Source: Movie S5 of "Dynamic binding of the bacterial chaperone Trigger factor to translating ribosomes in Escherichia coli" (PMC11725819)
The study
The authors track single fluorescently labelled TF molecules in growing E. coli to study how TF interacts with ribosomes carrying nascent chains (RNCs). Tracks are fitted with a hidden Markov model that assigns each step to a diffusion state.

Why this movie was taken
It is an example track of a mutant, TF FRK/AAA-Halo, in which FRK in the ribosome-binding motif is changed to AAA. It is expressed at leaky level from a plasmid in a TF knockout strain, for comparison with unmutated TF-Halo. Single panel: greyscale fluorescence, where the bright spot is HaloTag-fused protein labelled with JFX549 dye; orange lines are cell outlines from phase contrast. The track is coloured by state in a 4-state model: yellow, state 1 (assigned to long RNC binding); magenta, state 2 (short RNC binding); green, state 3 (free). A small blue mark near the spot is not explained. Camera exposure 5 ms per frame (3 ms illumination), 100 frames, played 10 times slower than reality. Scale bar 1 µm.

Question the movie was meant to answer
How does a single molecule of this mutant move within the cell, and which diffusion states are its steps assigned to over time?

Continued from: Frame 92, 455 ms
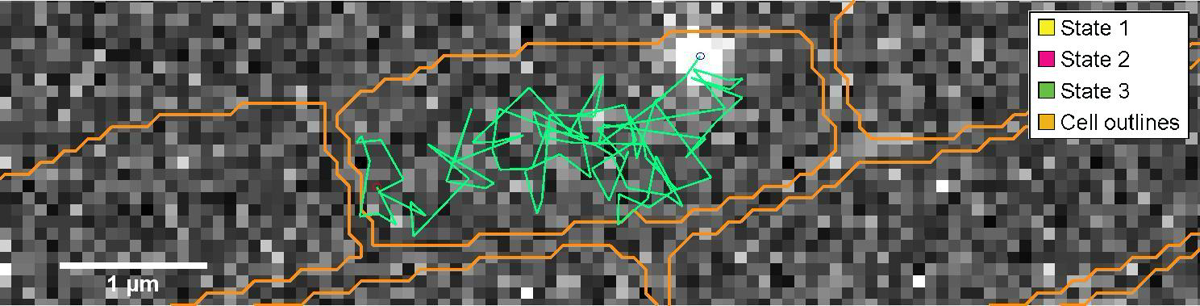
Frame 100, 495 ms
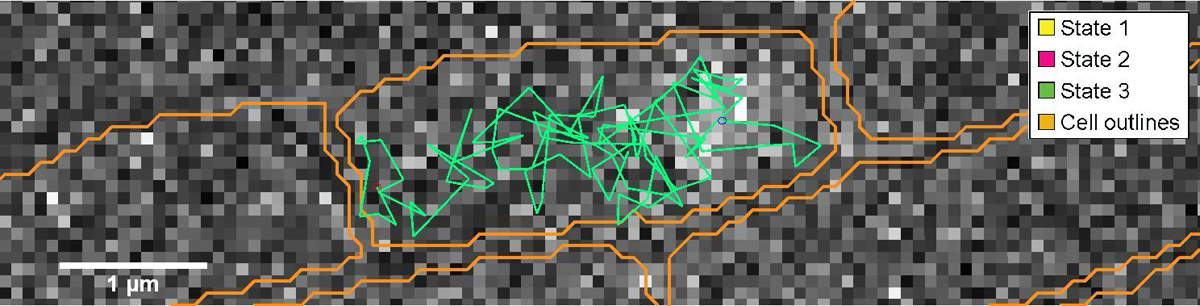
The mutant TF molecule has now reached both ends of the cell as free protein, with every step still assigned to state 3. It recrosses the cell's width, then makes a step of about 0.6 µm toward the unvisited pole. By 485 ms it comes within roughly 0.1 µm of that polar wall, then turns back and ends about 2.5 µm from its starting pole.

The two shortest steps, about 0.15 and 0.2 µm, occur at this pole, where ribosomes are probably abundant. Confinement and chance explain them, and steps of about 0.35 µm follow immediately, so lasting capture is unlikely. The final JFX549 signal is faint and spread, making its endpoint uncertain.

These steps imply about 7 µm²/s, compatible with 5 overall, which also makes traversal in half a second plausible. Across the roughly 500 ms recording, no step is scored as bound. That fits weakened ribosome docking, but proving it needs many tracks and unmutated TF; contacts within one frame remain undetectable.

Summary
Trigger factor is known to bind ribosomes through L23, shield emerging chains, then release and diffuse to another ribosome. Replacing FRK with AAA should weaken docking, leaving the chaperone mostly free. That is how this molecule behaved: every visible step was scored state 3. It wandered within one polar region until about 65 ms, entered the cell interior by 80 ms, and reached roughly mid-cell at 160 ms. It then explored mid-cell, repeatedly crossing the width and being turned back at the envelope. It entered the far half by 355 ms, returned to mid-cell by 425 ms, and came close to the opposite pole at 485 ms before turning back. Overall it moved at an apparent 5 µm²/s, within the 4–10 µm²/s expected of a free protein of 47 kDa and far above the roughly 0.2 µm²/s of translating ribosomes (PMC5461404), and covered nearly the whole cell, a little over 3 µm long, in about half a second. Very short steps, such as 305–310 ms, were soon followed by longer ones, and the slowest run (160–185 ms) still carried it about 0.7 µm. Ribosomes were not labelled, so binding or its absence is inferred from motion.

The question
The movie answers this clearly for one molecule: the mutant moves by apparently random, fast diffusion through almost the entire cell, with every visible step assigned to state 3 (free) and none to states 1 or 2. The 80, 160 and 320 ms frames show its progress, and the 495 ms frame shows the whole track. The faint mark at the starting pole, present from the second frame, marks the track's start. The movie only partly addresses the mutation's effect. One track cannot give the bound fraction, and there is no unmutated TF here; in the study's example track of unmutated TF sampling ribosomes (Movie S3), steps scored as short binding were typically about 0.05–0.07 µm, against about 0.26 µm for this mutant, but both tracks were chosen as examples. Other work found that a slow fraction of this mutant persists in cells, though smaller (PMC9452904). Contacts shorter than a 5 ms frame would be missed. Blurred spots make some positions uncertain, and a few (145, 230, 300 and 350 ms) lie exactly midway between neighbours without a clear spot, so they were probably filled in.

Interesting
1. *Mid-cell did not exclude the chaperone.* The molecule passed through it repeatedly, so free TF may penetrate the nucleoid and reach ribosomes on either side. A binding-defective mutant of another ribosome-binding protein, EF-P, likewise spread evenly through the cell (PMC5461404). Confidence is low, because DNA was unlabelled and the track is two-dimensional. Label DNA and track TF in three dimensions.

2. *Apparent mobility varied by place and time.* Estimates ran from about 3 µm²/s at the first pole (0–65 ms) and beside the wall (170–235 ms) to 8–9 in the interior (65–105 ms). Confinement and chance probably explain this; local crowding or very brief contacts could add to it. Confidence is low. Map mobility over many tracks, compare with simulations in the same cell shape, and use a similarly sized inert Halo fusion as control.

3. *A one-frame pause occurred at 305–310 ms with a clear signal in both frames.* It could be a fleeting contact with a nascent chain despite weakened docking, but the signal was not compact and about one such step is expected by chance. Confidence is very low. Image faster, count pauses over many tracks, and test whether puromycin, which releases nascent chains, reduces them.

